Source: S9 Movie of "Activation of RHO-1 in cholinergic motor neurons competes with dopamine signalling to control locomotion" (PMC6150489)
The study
The authors use adult C. elegans to ask how the small GTPase RHO-1, acting in cholinergic motor neurons, and dopamine signalling affect locomotion. Body curvature is measured by tracking single worms on agar plates.

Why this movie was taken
It is a representative recording from a transgene dose series. The worm expresses constitutively active RHO-1 (G14V) from the unc-17 promoter in cholinergic neurons (nRHO-1*), carries the deletion allele dat-1(ok157) in the dopamine re-uptake transporter gene, and has a transgene made by injecting 1 ng of plasmid with dat-1 under the cat-2 (dopaminergic neuron) promoter, the lowest dose; line 1. The caption prints the transgene as "dat-2", but the text says dat-1. Single panel, transmitted light, no fluorescence shown; marks left in the agar surface are visible. The tracking method uses 1-day-old adults on a bacterial (OP50) lawn; that this clip comes from it is likely but not stated. No clock or scale bar; frame interval not given.

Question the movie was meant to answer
How does a worm of this genotype move, and how strongly does its body bend as it crawls?

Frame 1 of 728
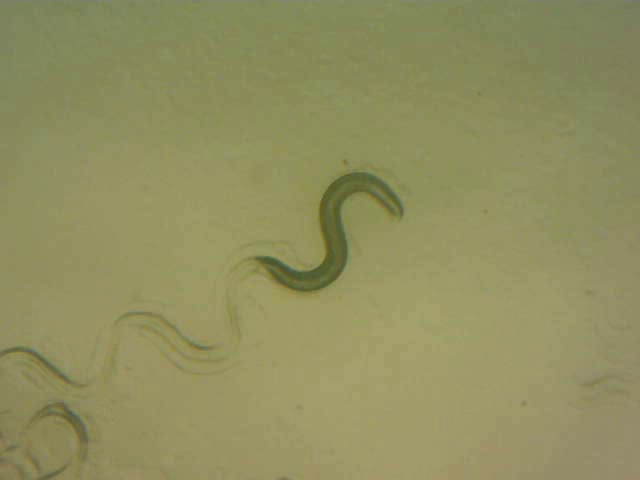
The body of this adult worm is a neuromuscular wave generator. Cholinergic motor neurons contract muscle on one side, GABAergic neurons, driven by cholinergic ones, relax the opposite side, and proprioceptive coupling normally passes each bend from head to tail. On agar, alternating dorsal and ventral bends push against the surface and drive the worm along.

Here, active RHO-1 in the cholinergic neurons probably raises acetylcholine release; other work links RHO-1 to more release through DGK-1 inhibition and diacylglycerol. Dopamine from a few mechanosensory neurons tunes this circuit through receptors on motor neurons, and DAT-1 normally clears it. The deletion should prolong dopamine signalling, while the low-dose dat-1 transgene may restore some re-uptake in the dopaminergic neurons. The movie tests how deeply such an animal bends.

At this moment the worm holds a deep S, with two strong opposite bends spanning most of its length, so muscle activity is alternating along the body. The paler, blunter end is probably the head; the darker, tapering end meets a sinuous groove, suggesting recent forward crawling. The groove's repeated curves record earlier body waves, and its parallel lines may mean imperfect retracing or reversals. One frame cannot show speed, or separate the effects of RHO-1 and dopamine.

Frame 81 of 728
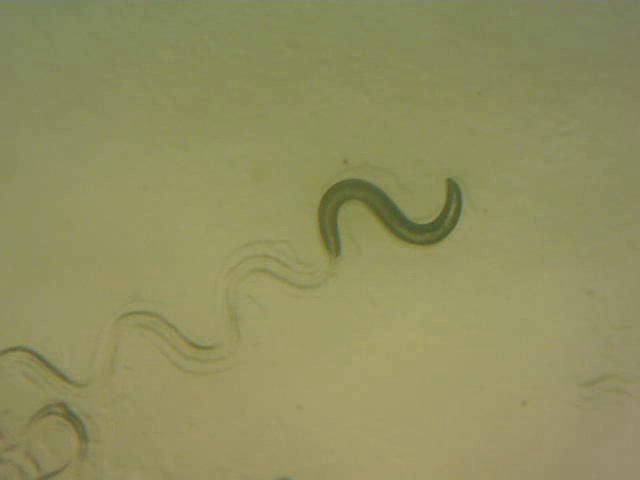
The worm is crawling forward: its head makes new bends, and the circuit passes them tailward. The paler end leads, confirming it as the head. The head first swings to the opposite side and starts a new bend, slackens briefly, then flexes more deeply the same way. Meanwhile the tail slides out of the old rear bend, so the body has turned over about half a wave.

The middle bend stays almost fixed on the agar while the body threads through it and advances by over a third of its length. Bends thus move backward along the body at nearly the speed the worm moves forward, with little slip, probably because proprioception makes each segment copy the one ahead. The bends stay deep as they travel, so coordination is good in this genotype, though only comparison strains can say which mutation sets the depth.

The fresh trail behind the tail already has paired lines after one pass, so the earlier parallel lines need not mean reversals.

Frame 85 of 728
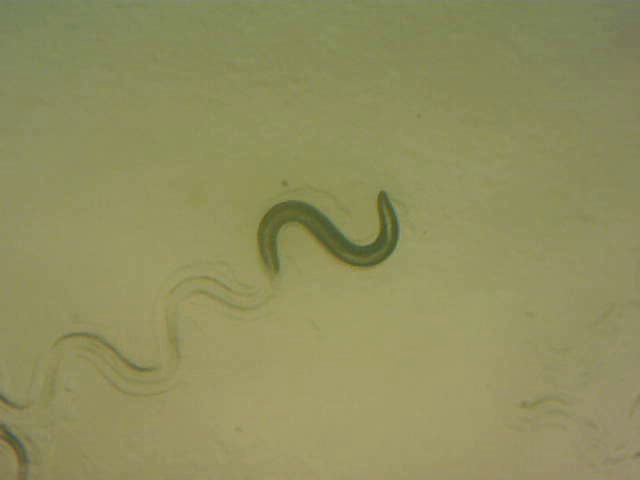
The worm keeps crawling forward at about its recent pace, holding the same muscle pattern while its body slides along it. Against the agar marks, nose and tail each advance by only a few percent of body length over this short interval, while the two main bends stay put. The whole plate shifts because the view is recentred, so the apparent backward drift is not a reversal.

As in the previous note, bends stay nearly fixed on the agar while the body moves through them. Each segment is probably handing its contraction to the one behind, so the posture lasts even though different muscles hold it. Both bends stay deep, with no sign of the wave weakening toward the tail.

The nose, curled inward before, now points more nearly straight ahead. The head muscles may be easing off this bend before swinging to the other side, but the change is slight and no opposite bend has formed yet.

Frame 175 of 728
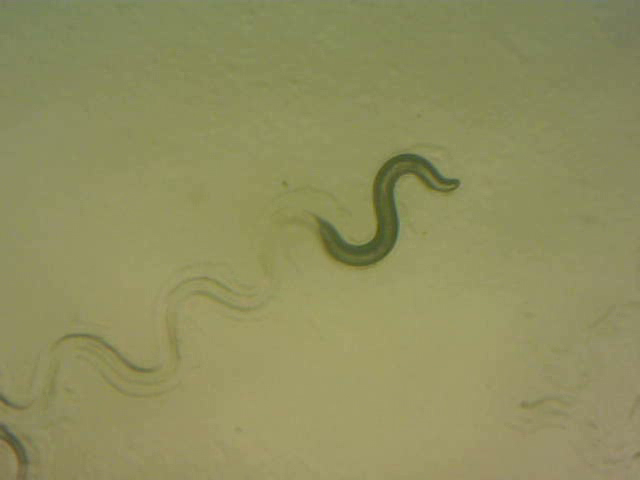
The worm has completed another half wave of forward crawling, and its head has now made the opposite bend suggested earlier. The anterior first straightens out of its old curl, then curves to the other side until the nose bends sharply over. Head and neck motor neurons have probably switched which side's muscle they drive. The nose tip has just flexed back, either starting the next bend or making a small exploratory movement.

The plate stays still in view here, so the advance of roughly 40% of body length is real. The tail draws out of the old rear bend, while the former anterior bend keeps its place on the agar and now shapes the posterior half. It remains deep there, supporting tailward handover without obvious weakening.

Progress is uneven: the tail moves quickly while the head straightens, then slows as the new bend begins. Propulsion may drop briefly while that bend builds, or the worm may simply vary its pace.

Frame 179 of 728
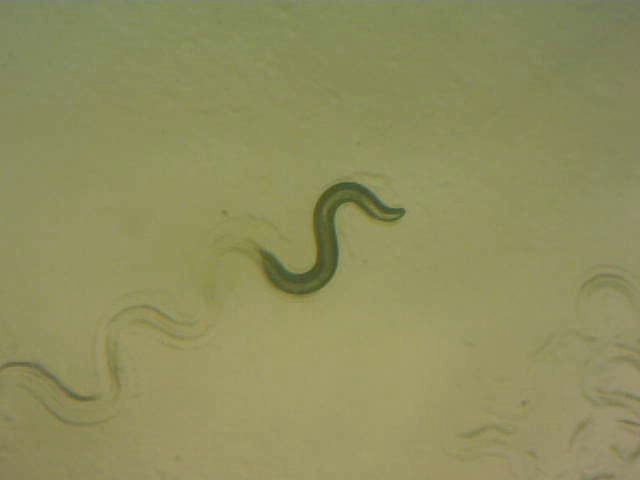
The worm creeps forward by only about 1–2% of its body length, so its motor circuit is mostly holding one phase of the crawling wave. Measured against the old groove, nose and tail both advance slightly while the two deep bends stay in place. The larger apparent backward shift comes from recentring of the view. Because both ends advance by about the same amount along an almost unchanged curve, muscle on each side is probably keeping its tone while the body slides slowly through the bends.

The nose tip stays flexed back, and its upturn is perhaps a little smoother and deeper. This slightly favours the start of the next head bend over a brief exploratory flick, but the flexion has not yet spread into the neck.

Strongly curved grooves now in view ahead of the worm record earlier tight bending, but they cannot be assigned to this animal.

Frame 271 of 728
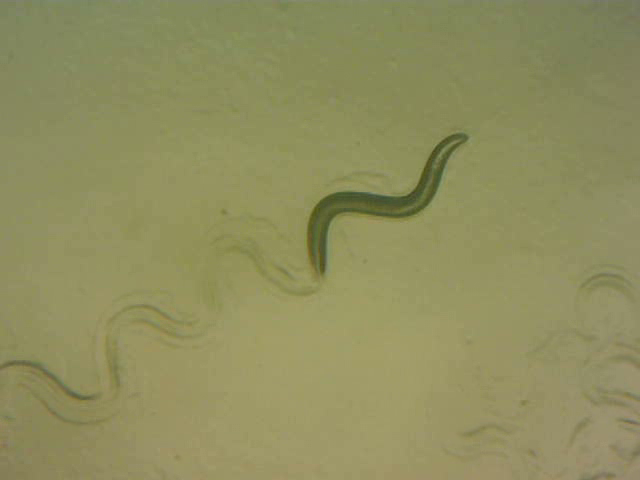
The worm takes another half-wave forward, and the nose flexion left open in the last note becomes the next head bend. The worm first almost stops while the nose slackens, then the head flexes in steps, deeply by mid-interval, and the curve spreads into the neck and anterior body. As the head straightens, the nose tip flicks outward, falls back, and has just begun to curl the opposite way again. Nose motor neurons are probably switching sides more than once before the tail has left the old wave.

The tail draws around and out of its rear bend, advancing about a third of a body length against a stationary plate. It moves fastest as the head reaches its deepest flexion, then slows as the head straightens, again showing uneven propulsion.

The former anterior arch opens as the midbody enters it, losing about half its peak curvature at the time of that surge, and slips slightly inside its former track. It becomes sharper again at its rear corner. The opposite bend behind it stays tight right to the tail. Curvature is therefore not kept evenly as bends pass back, perhaps through fluctuating motor drive, a difference between the two sides, or less firm grip on the agar.

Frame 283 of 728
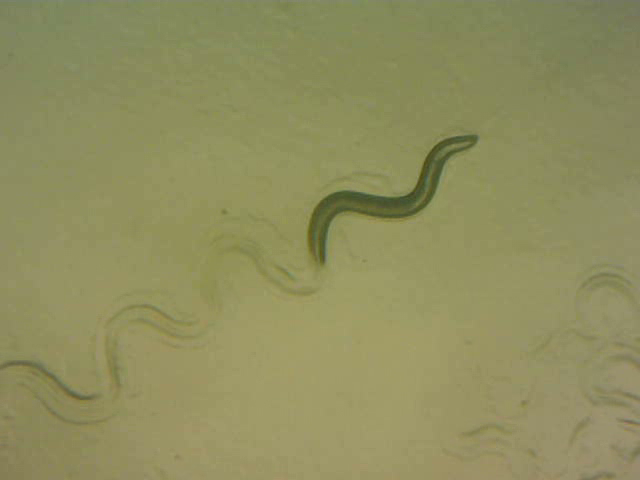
The worm carries its head switch through: the new bend moves from the nose tip into the neck while the rest of the body crawls forward. The nose first curls further to the new side, then eases and tips slightly back, yet the neck behind it stays curved. The curve has therefore been kept and shifted tailward, as expected if neck muscles take over as the nose muscles let go. The nose's rise and fall is probably a small foraging movement riding on the slower crawling wave; in other work, head motor neurons such as RMD and SMD drive such movements partly independently of the body wave. It could instead be the first hint of the next head bend.

Against a stationary plate, the tail advances by about 4% of body length and the two rear bends hardly change shape or place. Over so short an interval that is close to the worm's average pace. Building a new head bend therefore does not by itself slow propulsion, and the body threads through its rear bends with little slip.

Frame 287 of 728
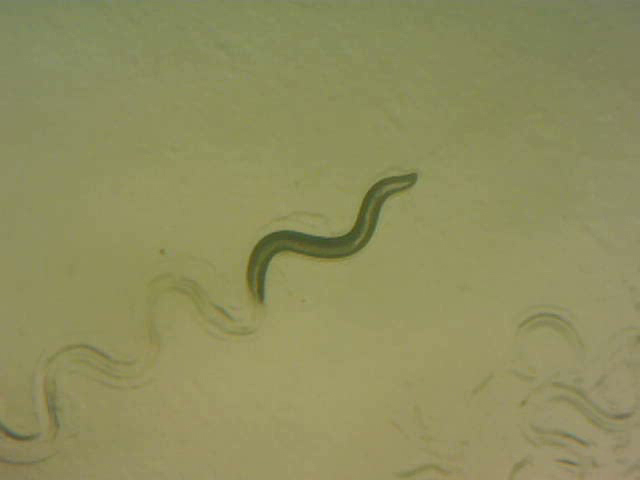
The worm creeps forward with its crawling wave held at one phase. Against the agar marks, nose and tail each advance by about 1% of body length, and the neck bend and both rear bends keep their shape and place. The apparent backward move of the whole animal comes from recentring of the view. This is somewhat slower than its average pace, but the interval is too short to call a pause.

Holding deep bends while the body slides through them suggests that the motor neurons are keeping up muscle tone on the inner side of each bend, perhaps helped by the grip of the groove.

The nose tip stays tipped slightly back, perhaps a little more than before, but the neck has not followed. Whether this is foraging or the start of the next head bend therefore remains open.

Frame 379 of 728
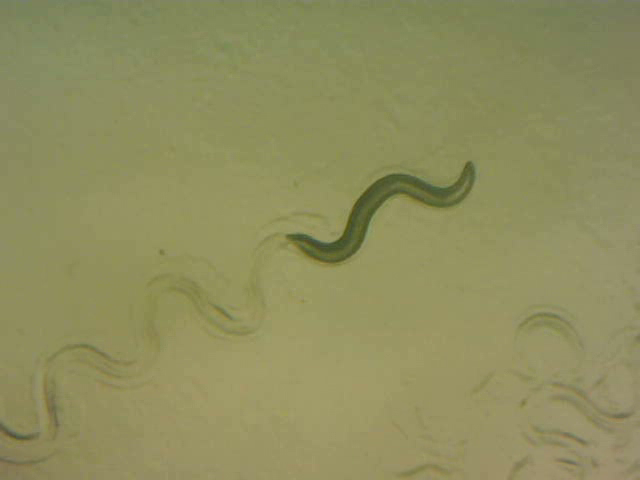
The worm crawls on by about half a wave, its tail sliding roughly a third of a body length along its own track on a stationary plate. The backward tip of the nose left open earlier was not the start of a sustained head switch: the nose first swings into the existing neck bend and deepens it to a tight arch. That favours a brief foraging movement. Only then does the nose reverse, and this time the curve grows through the head into a strong opposite bend, so head motor neurons have probably changed sides.

The tight arch keeps nearly the same place on the agar as the midbody moves into it, but opens noticeably, while the trough behind it stays deep. As in the previous cycle, it is the bend on this side that opens. It may be losing muscle drive as it is passed back, or partly slipping.

The tail almost stops as the nose reverses but speeds up while the new head bend deepens, so bend building alone does not explain slow progress.

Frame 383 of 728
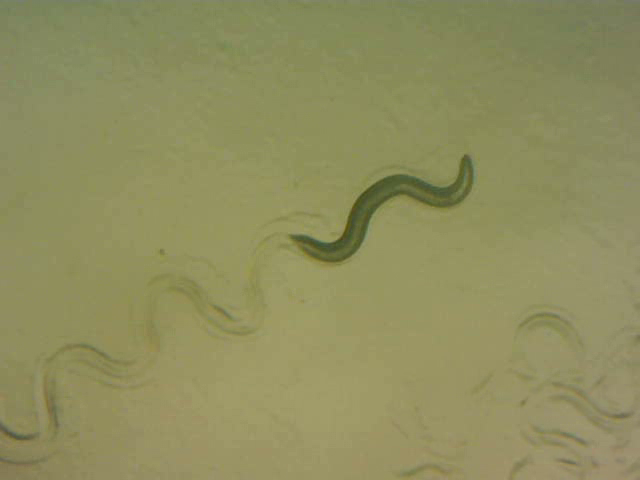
The worm keeps crawling forward while its new head bend deepens slightly, so head motor neurons are probably still driving muscle on the inner side of that curve. The nose moves ahead by about 2–3% of body length and turns a little further inward. With the plate stationary, the tail slides forward along its track by 1–2%. The nose's extra movement therefore probably combines forward travel with added flexion.

The tail's advance is close to the worm's average pace. This agrees with the last note that building a head bend need not stall propulsion, although the interval is short.

The midbody arch goes on opening a little, drawing away from the inside of its groove, while the deeper trough behind it holds its depth and place. The loss of curvature is thus continuing on one side of the body only, probably because muscle drive to that midbody bend is falling or the trunk is slipping inward.

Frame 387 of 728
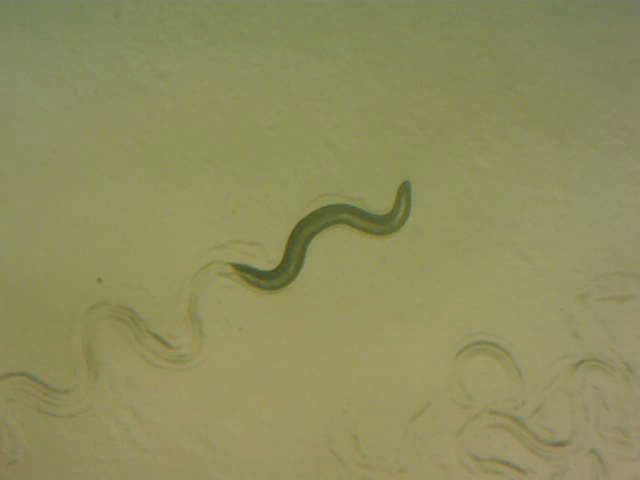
The worm crawls on, but its newest head bend has stopped deepening, so drive to the muscle on the inside of that curve has probably levelled off. Measured against the agar marks, the nose gains about 1–2% of body length and the tail no more than that. The large apparent retreat comes from recentring of the view.

The nose now points slightly less inward than before, while the neck bend behind it keeps its depth and its place on the agar. Nose muscles may be easing ahead of the neck, as they did earlier when the bend was handed tailward. This could be a small foraging movement or the first sign of the next switch, and no opposite curve has formed to decide between them.

The midbody arch keeps opening and sits further inside its groove, whereas the rear trough stays fixed and deep. The wave pattern is otherwise held, so the slackening is confined to the midbody bend on one side.

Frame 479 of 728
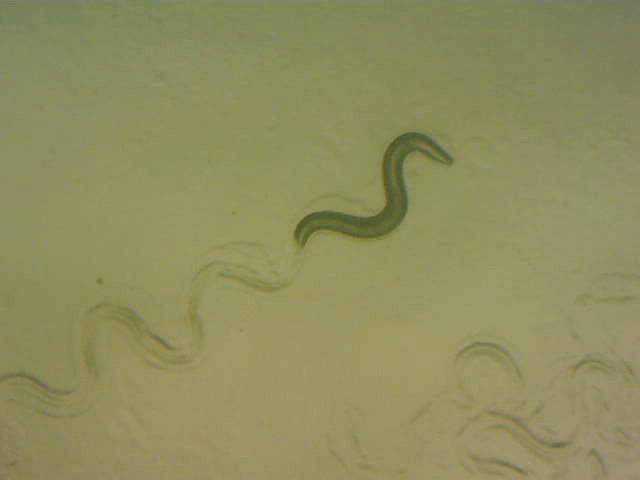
The worm crawls forward another half wave and makes its next head bend on the opposite side. The slight easing of the nose in the last note was not the start of this switch: the nose first flexes deeper into the old bend, then the head straightens and curves the other way. Midway, the nose tip tips back briefly while the neck keeps its curve, and then the whole head flexes into a tight arch. This repeats the earlier sequence of a small nose reversal and then deeper bending, so foraging movements are probably riding on a slower, persistent drive to the neck muscles.

The previous head bend stays close to its place on the agar and remains about a right angle as the midbody enters it. The arch behind has flattened below its old groove, so some slip or loss of muscle drive accompanies its passage tailward.

On a stationary plate the tail advances about a third of a body length without a clear stall, even as the head switches, which weakens the link between head bending and slow progress.

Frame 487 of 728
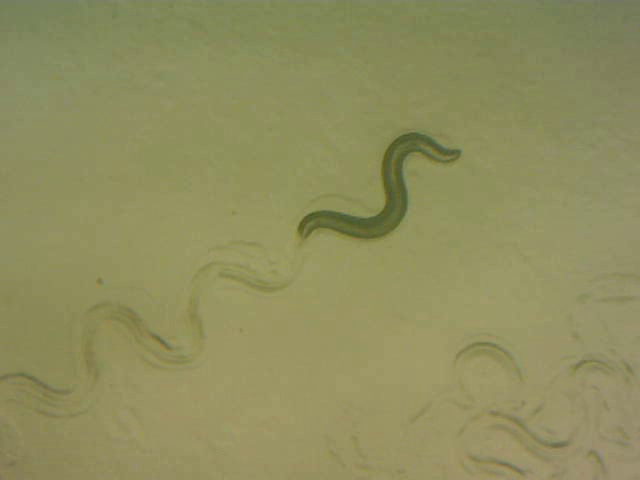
The worm tips its nose back out of the tight head bend while its neck stays curved, so the nose muscles have probably switched sides ahead of the muscles behind them. The tip begins to turn back early in the interval, and the reversal then grows steadily. The front of the head now has a shallow opposite curve, with the nose pointing nearly straight ahead instead of inward. Twice before, a similar nose reversal gave way to deeper flexion in the old direction, so this may be foraging on top of sustained neck drive. It could also be the start of the next head bend, but the neck has not followed.

Meanwhile the tail advances by about 3–4% of body length on a stationary plate, roughly its average pace or slightly faster. Nose reversal therefore need not slow the worm. The neck arch and the two bends behind it stay almost fixed on the agar with little further flattening, so the body is threading through them with little slip.

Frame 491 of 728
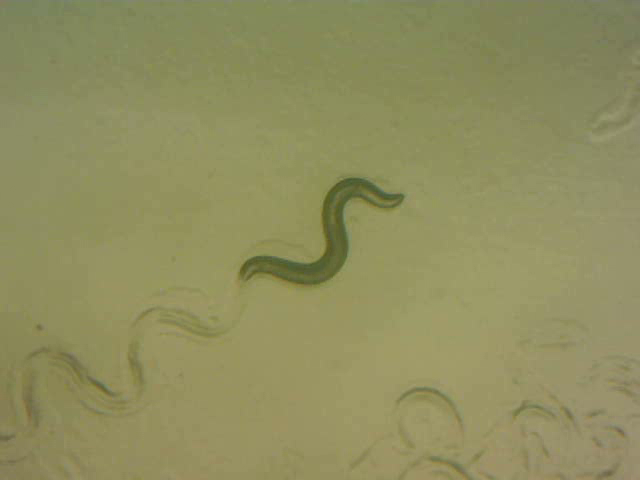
The worm creeps forward with its crawling wave held at nearly one phase, while the nose stays flexed back and perhaps turns slightly further. Against the agar marks, nose and tail each gain only about 1–2% of body length; the large apparent retreat comes from recentring of the view. The neck arch and the rear bends keep their shape and place, so motor neurons are probably sustaining muscle tone on the inner side of each bend as the body slides slowly through with little slip.

The front of the head now shows a slightly clearer opposite curve, with the tip turned up out of the old bend. Head muscles on the new side are probably still being driven, rather than relaxing back at once. This leans a little toward a real head switch, but earlier reversals also lasted a while before giving way to deeper flexion. Because the curve has not spread into the neck, foraging remains possible.

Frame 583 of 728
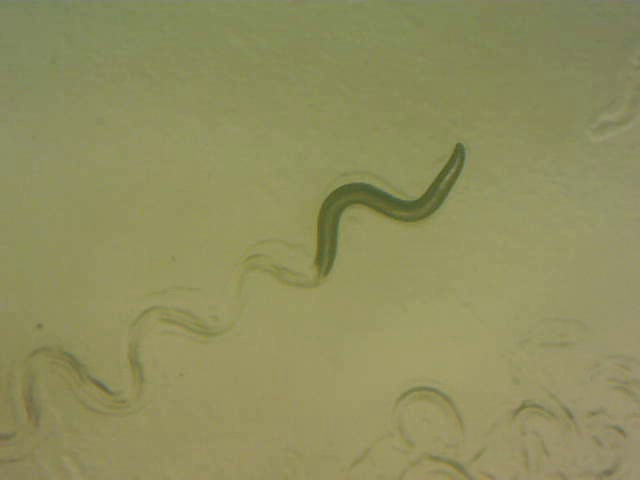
The worm crawls on by another half wave, and its motor circuit completes the head switch on a second attempt. The nose reversal left open in the last note was not sustained: the nose first swings back into the old bend, then reverses again, and only this time does the curve grow through the head into the neck. That is now a recurring sequence, supporting brief nose movements riding on slower neck drive. Once the new bend is deep, the nose tips outward and then lines up with the head, leaving the anterior nearly straight ahead of a neck bend that persists but opens.

Against a stationary plate the tail advances about a third of a body length, unevenly: it almost stops while the nose falls back, moves fastest as the head switches, and slows again as the new bend deepens.

The former neck arch now shapes the midbody, but it has widened and sits inside its groove, as the arches on this side did in earlier cycles. The opposite trough keeps its curvature on its way to the tail. The flattening is thus one-sided, so a simple loss of drive with distance from the head does not explain it. Weaker midbody muscle on that side, or uneven slip, is more likely.

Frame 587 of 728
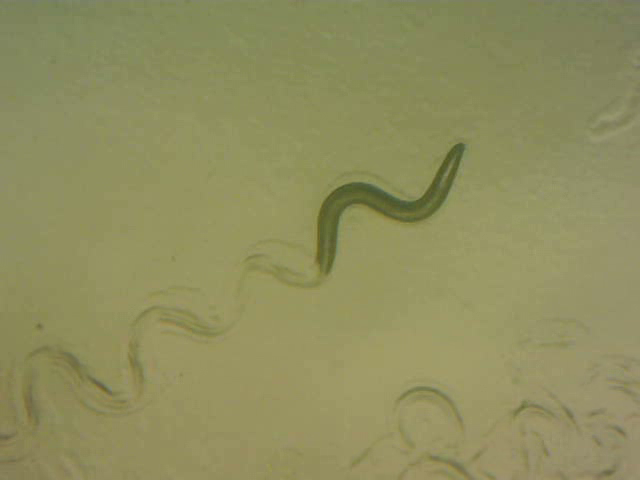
The worm reverses its nose tip while the rest of its crawling wave holds. The tip was turned slightly into the current head bend and now points slightly outward, whereas the part of the head just behind it has moved a little further inward. Nose muscles have probably switched sides while muscles behind them still pull toward the old one, giving the front of the head a faint opposite curve. The neck bend keeps its depth, so the reversal has not spread tailward. Similar reversals have more often fallen back than grown into a new head bend, so a brief foraging movement fits at least as well as a switch.

On a stationary plate the tail advances only about 1% of body length, and the widened midbody arch neither opens further nor moves within its groove. Motor neurons are probably sustaining tone along the trunk, with little added slip over this short interval.

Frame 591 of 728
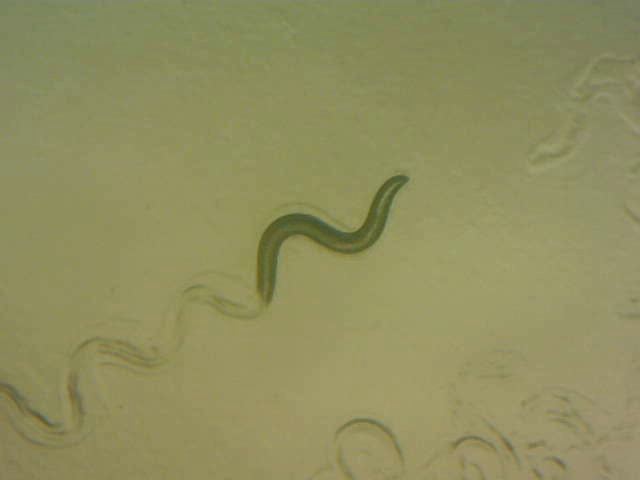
The worm strengthens its nose reversal while the rest of its body almost stops. The faint opposite curve of the last note has become a distinct outward hook at the front of the head. It is already clearer early in the interval and deeper by the end, so nose muscles on the new side are probably still being driven rather than relaxing back. Just behind them, the neck keeps its old bend at about the same depth. The two regions are therefore active on opposite sides, and this now leans a little toward a real head switch. Earlier reversals also held for a while before falling back, so foraging remains possible.

Against the agar marks, the tail advances by less than about 1% of body length and the neck bend and midbody arch hold their place and shape. The large apparent retreat is recentring of the view. The trunk is probably keeping muscle tone at one wave phase, so the nose's displacement is mainly sideways flexion rather than travel.

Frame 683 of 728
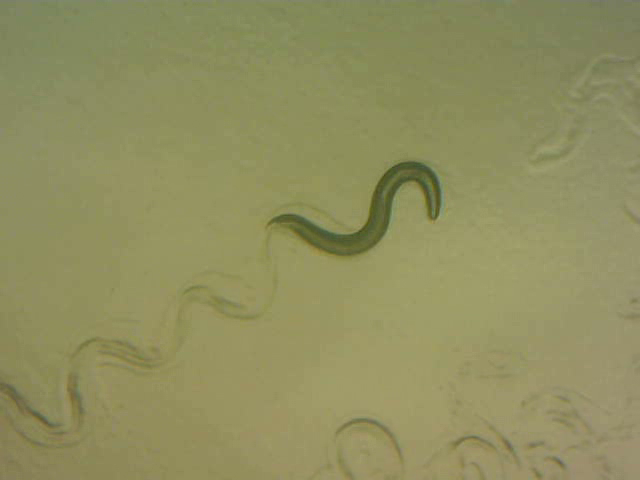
The worm crawls on by another half wave, and this time its nose reversal grows into the new head bend without first falling back into the old one. The nose tip twice eases back out of the new curve, but each time the neck keeps it. The curve then spreads through the head, so head motor neurons have probably switched sides to stay. False starts that return to the old bend are therefore common in this animal but not required. Late in the swing the nose tip briefly turns outward while the new arch holds, then the whole head flexes into a tight hook. This again fits small foraging movements riding on persistent neck drive.

On a stationary plate the tail advances only about a quarter of a body length. It hardly moves at first, speeds up once the head bend is established, and almost stops again as the head flexes into its hook.

The former neck bend keeps its place and much of its depth as the midbody enters it. The arch behind, on the side that has flattened before, lies inside its groove but stays sharply curved at its rear corner as the tail rounds it. One-sided slip or weaker midbody drive fits better than a weak tail.

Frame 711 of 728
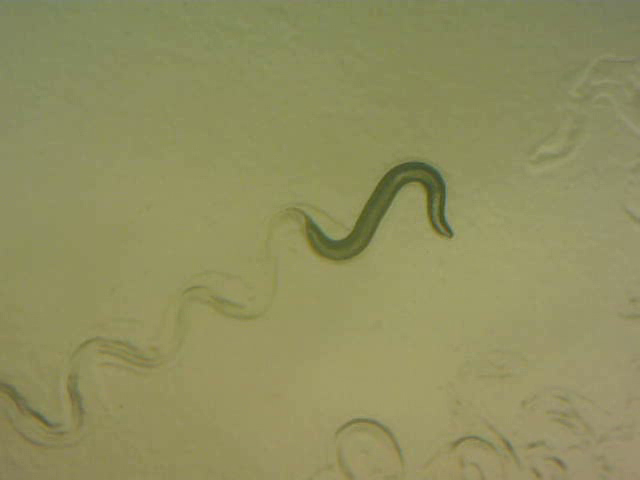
The worm crawls steadily forward while its nose makes another false start. The nose tip flips outward almost at once, swings back into line with the existing head bend, then turns outward a second time by the end. The neck arch stays deep and nearly fixed on the agar throughout, so nose muscles are probably alternating sides while neck muscles on the inner side remain driven. The second reversal may begin the next head bend, since second attempts have sometimes succeeded, but the neck has not followed.

On a stationary plate the tail draws out of the flattened last bend, advancing roughly a tenth of body length, close to the worm's average pace. Nose flicks therefore do not interrupt trunk propulsion.

The trunk behind the neck arch straightens, and the trough behind it shifts slightly backward yet tightens as posterior segments enter it. Some slip therefore occurs, but bends do not always flatten as they pass tailward; posterior muscle can still bend strongly.

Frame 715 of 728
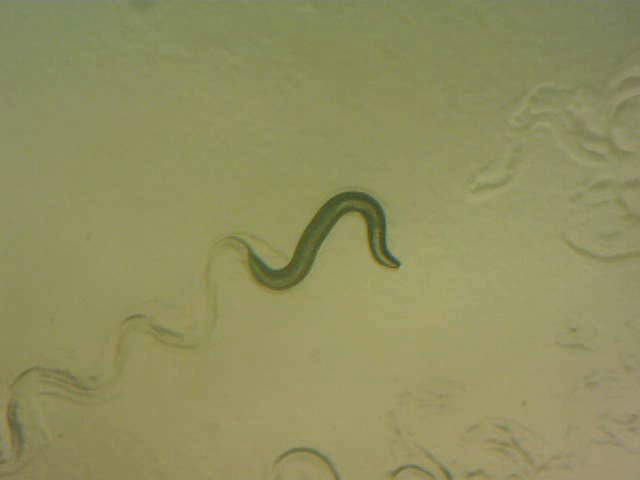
The worm turns its nose further outward while the rest of its crawling wave hardly moves, so nose muscles on the new side are probably still being driven. The second reversal from the last note is being sustained: it deepens early in the interval and continues to the end. The front of the head now forms a smooth opposite curve rather than only a turned tip. Behind it, the neck arch keeps its depth and its place on the agar, so neck muscles are probably still active on the old side. This leans toward the start of the next head bend, but similar reversals have fallen back before, and foraging remains possible.

Measured against the agar marks, the nose shifts by about 3–4% of body length, mostly sideways, whereas the tail advances by only about 1%. The apparent retreat comes from recentring of the view. The rear trough also stays put and stays deep, so posterior muscle is probably holding its tone with little further slip.

